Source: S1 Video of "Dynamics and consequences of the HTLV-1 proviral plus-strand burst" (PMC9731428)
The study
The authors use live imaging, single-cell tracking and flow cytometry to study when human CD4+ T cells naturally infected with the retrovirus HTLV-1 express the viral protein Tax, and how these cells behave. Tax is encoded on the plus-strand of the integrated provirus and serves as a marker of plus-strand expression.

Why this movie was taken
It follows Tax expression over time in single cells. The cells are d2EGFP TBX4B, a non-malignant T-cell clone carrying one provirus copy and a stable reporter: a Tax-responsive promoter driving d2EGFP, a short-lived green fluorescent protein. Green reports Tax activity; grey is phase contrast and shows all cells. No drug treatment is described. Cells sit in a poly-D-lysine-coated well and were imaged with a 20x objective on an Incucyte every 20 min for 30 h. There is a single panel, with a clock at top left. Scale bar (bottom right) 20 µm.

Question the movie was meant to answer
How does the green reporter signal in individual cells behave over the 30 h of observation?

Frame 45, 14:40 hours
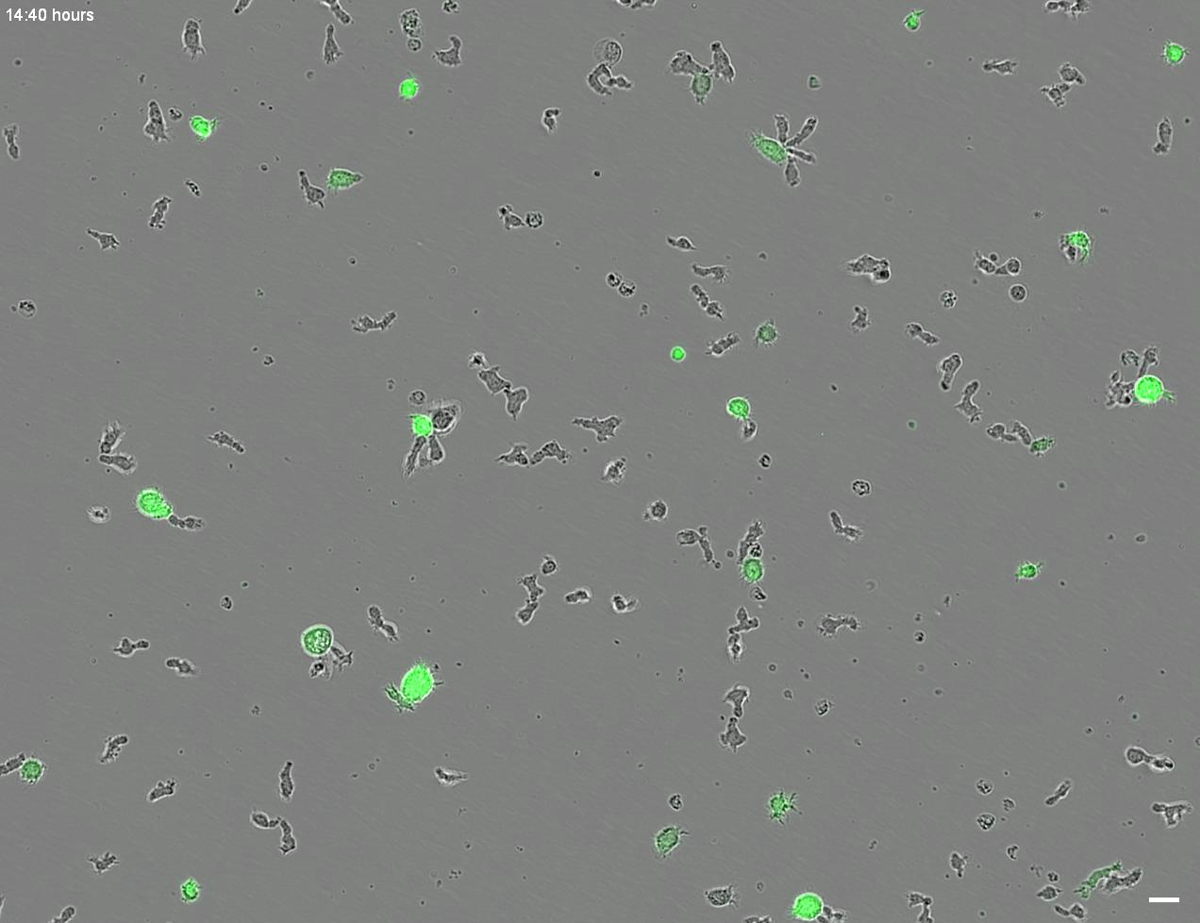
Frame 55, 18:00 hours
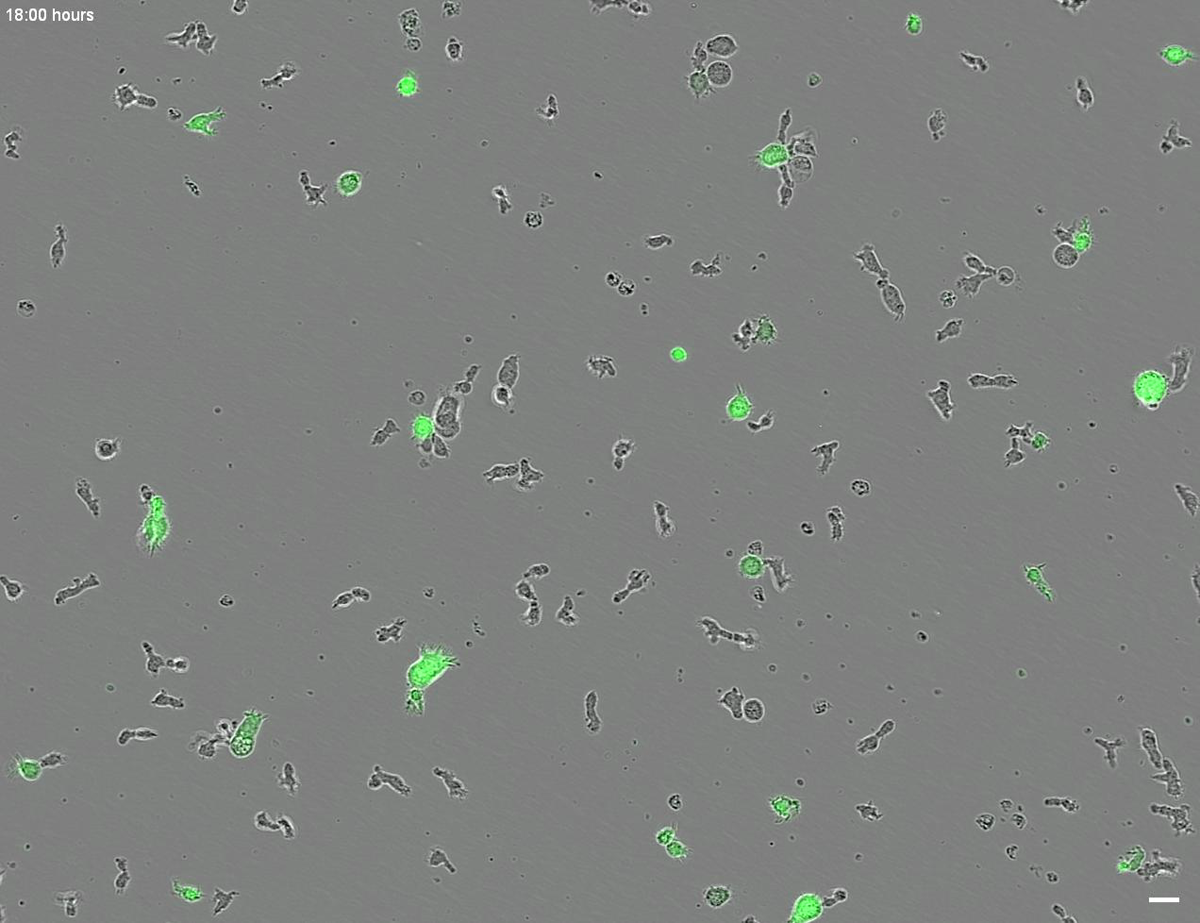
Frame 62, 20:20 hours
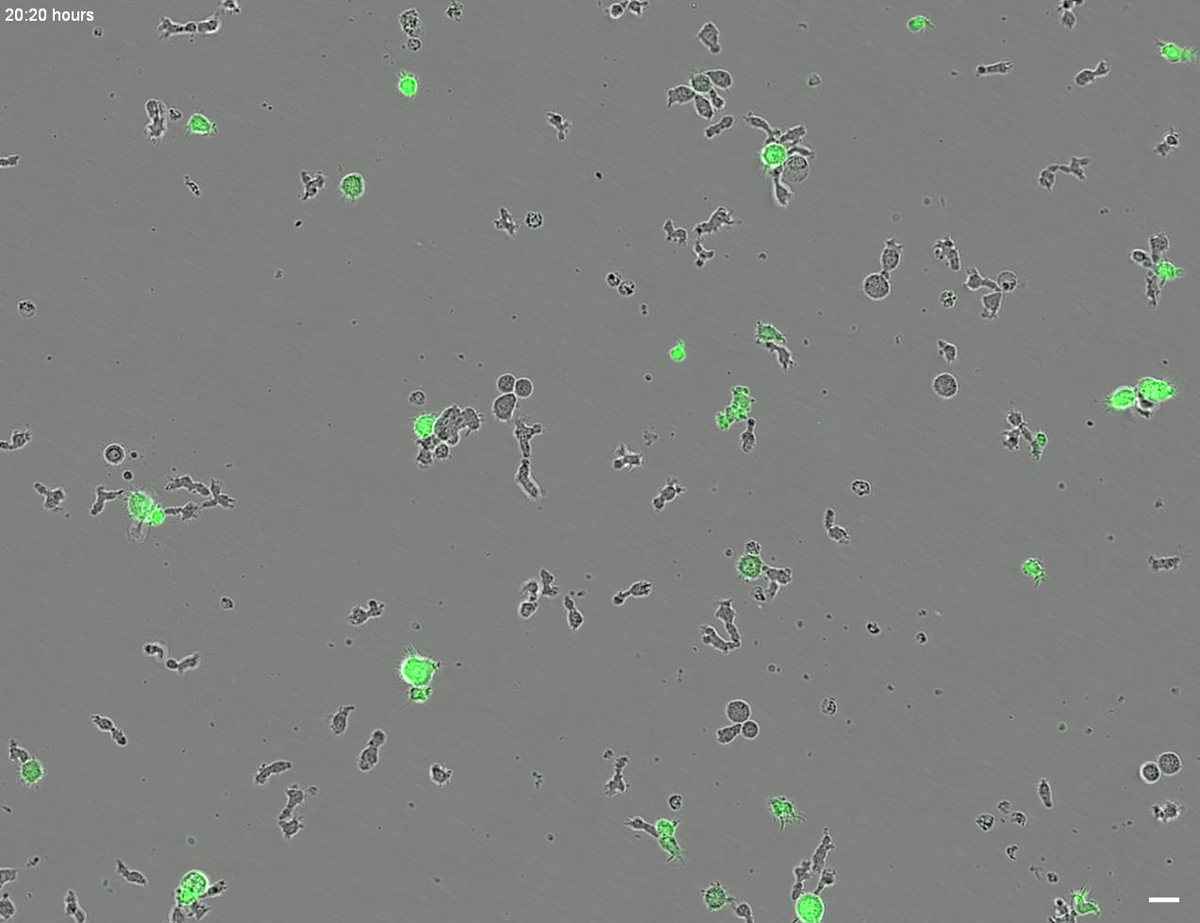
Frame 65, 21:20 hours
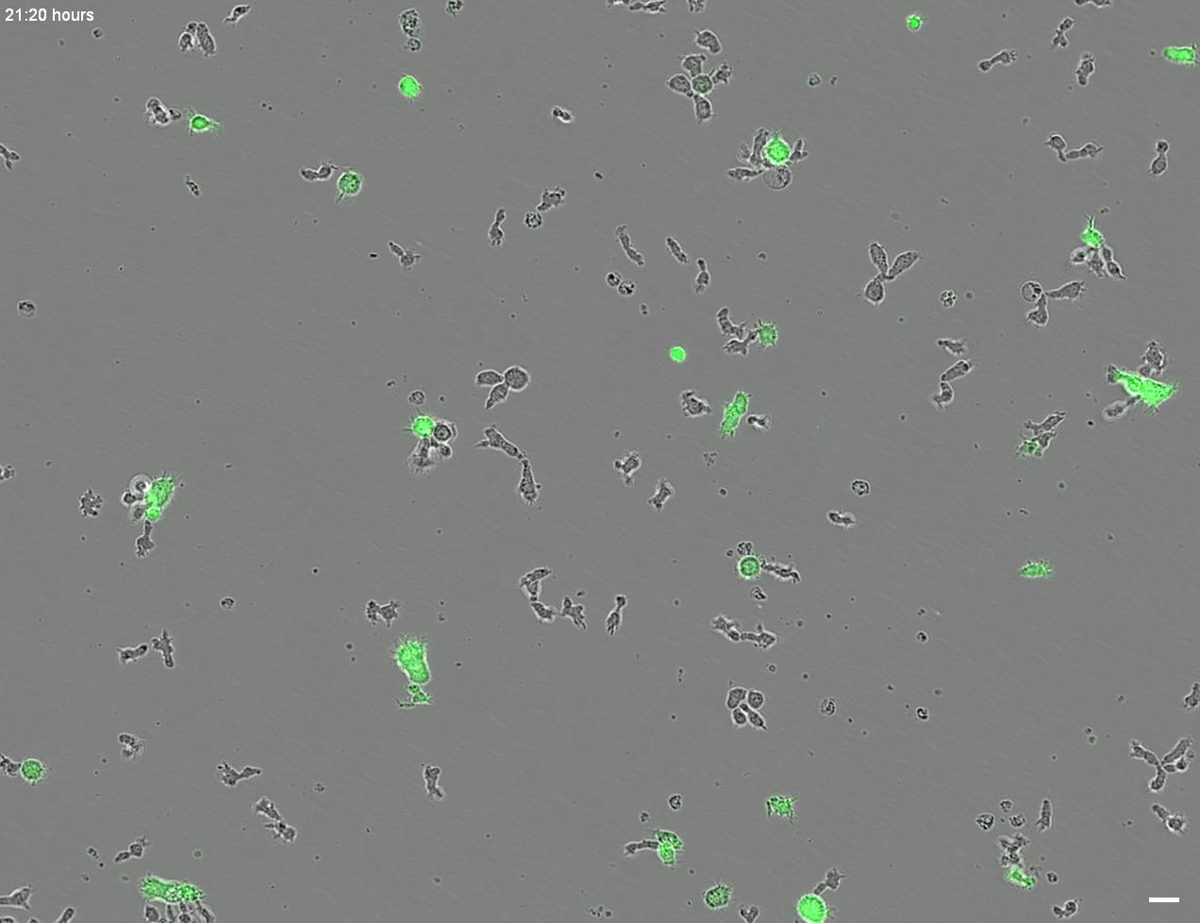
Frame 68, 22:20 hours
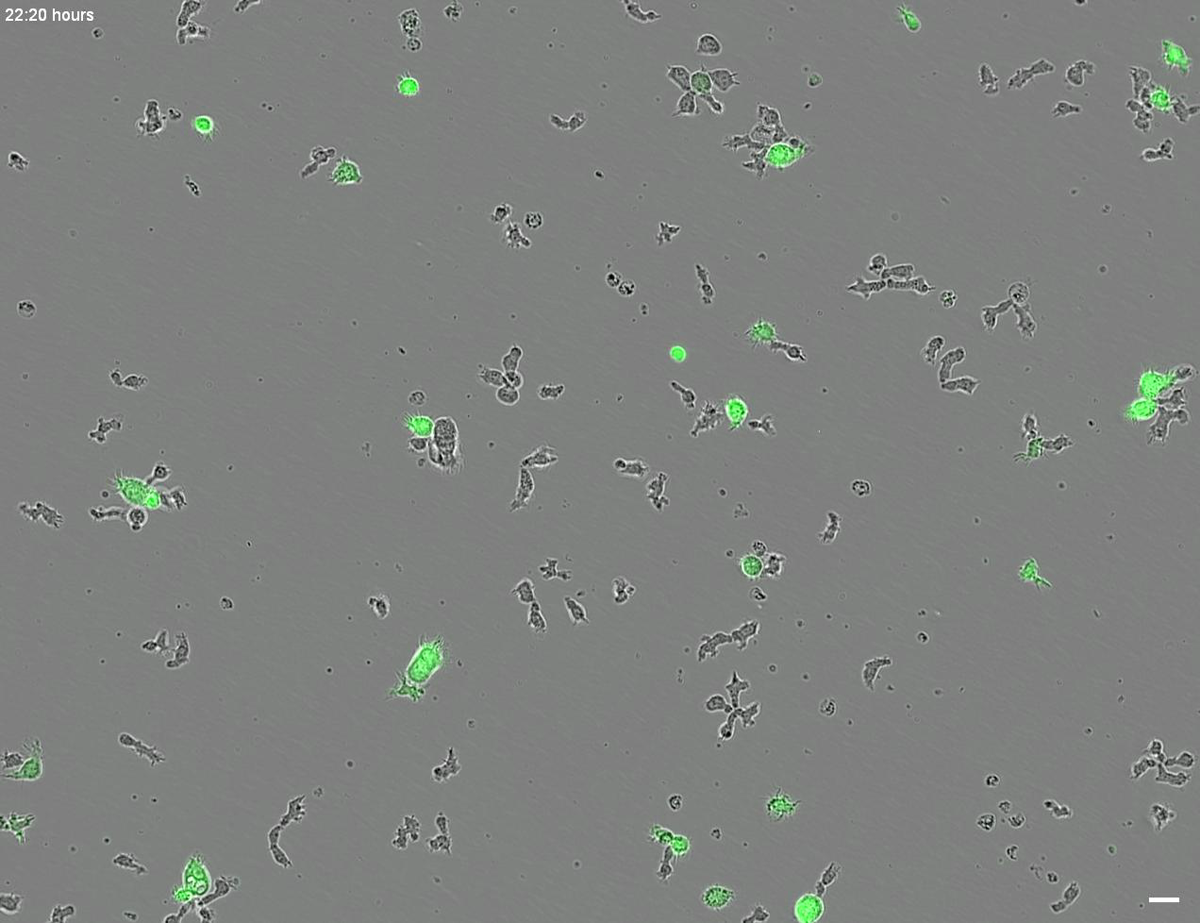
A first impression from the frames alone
Small reporter-positive companion stays at one pole of the brightest cell for about 16 h. In the close-ups a small, spiky body stays at the lower end of this very bright cell from about 13:40 to 30:00. It is joined by a narrow neck and clearly carries weaker reporter, for example at 18:00, 22:20, 25:20 and 29:40. Before that, small partners change position around the cell, and some look only faintly tinted, so signal in the companion may have grown during contact. My notes did not describe it. It could be a neighbour whose own provirus switched on, a daughter still joined by a bridge, a recipient of cytoplasm or membrane, or a tail or fragment of the bright cell. If it is a separate cell, contact-linked activation or material transfer would be a new feature. Glow from the saturated neighbour could explain part of the signal, but it fits poorly when the companion is stretched away on a neck.

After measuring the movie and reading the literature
A faint green cell clings to brightest cell
One weakly green T cell stays against the brightest green cell for at least 16 hours and becomes modestly brighter and then dimmer there; why it does so was not tested, and its own fluctuating virus activity is the simplest reading.

What is untested comes first. No nuclear or membrane label, unsaturated green data or labelled recipient exists here, so the cause of the companion's signal cannot be tested. What follows concerns one companion in one movie.

The observation holds. A spiky, weakly green body lies against the brightest cell in 40 of 40 frames viewed out of frames 42-91, mostly at the lower pole from frame 44. Its area is often 400-600 px, like free dark cells (median near 500 px). It crawls and changes shape by itself, and a grey gap is visible at frame 74. Against this, an automatic test separated the two in only 8 of 50 frames at threshold 20 and 2 of 50 at threshold 10. A separate T cell is the likely reading, not a proven one.

Contact may be older. A crawling cell touches the bright cell at frame 1 and a body is at its edge in most early frames viewed, but it is almost hidden in several of frames 14-34. The cell at frame 1 was tinted, 12.8 against a 95th percentile of 4.9 in free dark cells; because it already touched, and its reading fell close to controls by frame 8, this does not show signal before contact.

The green is not mainly glow. Around three other bright cells, 0 of 226 frame-wise silent contact objects had mean green above 10 beyond 10 px, against 68% of 60 at the target. Dark visitors beside this pair stay grey.

Growth is real but modest. Summed green rose 4.5-fold between frames 43 and 61, yet visible area rose 3.2-fold, leaving about 1.4-fold in the mean; it then fell. Beyond 10 px the mean went from 8-17 to 25-29 and back to about 11-13. Bright-cell and companion sums ran opposite (Spearman -0.68), which transfer could give, but step changes were unrelated (-0.12, p=0.40) and clipping spoils the comparison.

The simplest inference is a clone-mate with its own fluctuating Tax activity, held by adhesion. Every cell carries a provirus; the paper counts fluctuating, reactivating and transient cells and shows clumping. One other cell dims and rebrightens with dark partners attached. Silent partners of three bright cells show contact alone was not sufficient there; a primed recipient remains possible.

The paper does not describe this pair in the passages and figures I opened. S2 Video is too short. Protein transfer between T cells is known from abstracts only. This deserves a low score.

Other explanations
Optical glow as the main source (about 3%): against, empty background 8 px or more away is about 0 on average, 0 of 226 silent contact objects are bright, and dark visitors beside the pair stay grey at frames 26, 57 and 74-78. Closer in, some glow is likely (3.6-8.9 at 2-4 px in frames 1-41).
Protrusion, tail or fragment (about 5%): for, apparent neck and no clean separation in 42 of 50 frames at threshold 20; against, whole-cell size and gap at frame 74.
Daughter on a bridge (about 5%): for, neck; against, no division of the bright cell seen in frames viewed, and daughters of a divided bright cell look about equally bright (1 pair). A division before frame 1 is not excluded.
Transfer of reporter, Tax or membrane (about 14%): for, growth in contact and opposite slow trends; against, silent partners of 3 of 3 other bright cells stayed dark. Not directly tested.
Contact-triggered switch-on (about 8%): for, timing; against, same silent partners, n = 1. Not directly tested.

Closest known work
Nearest opened: PMC9731428 (source; text and Figs 1, 4, 5). Same: this clone and movie, fluctuating Tax classes, Tax-linked adhesion, contact between positive and negative cells. Left as new: only that one weakly positive cell modestly changed signal while held against a very bright one; no cause shown.
Known from search abstracts only, not opened: PMC7526893 and PMC5850991 (p8, and Gag in the first, pass between T cells), PMC6057998 (nanotubes), PMC5645716 (single-cell bursts), PMC6759572 (vesicles promote contact); checks. These are leads. Four searches found no abstract reporting contact raising a Tax reporter in an infected clone-mate; this is a thin search.

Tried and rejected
Glow: rejected as main source. Tail or fragment: disfavoured by size and by the frame 74 gap, but automatic separation failed in 42 of 50 frames at threshold 20 and 48 of 50 at threshold 10. Field-wide gain drift: other green keeps rising while the companion falls after about 21 h. Signal balance between the two cells: slow trends opposite, step changes uncorrelated, clipping prevents a balance. Summed green as proof of growth: rejected, since area accounts for most of it. Tint at frame 1 as proof of signal before contact: rejected, since the cell already touches. First crops of other bright cells were off target, replaced by checks. S2 Video: too short.

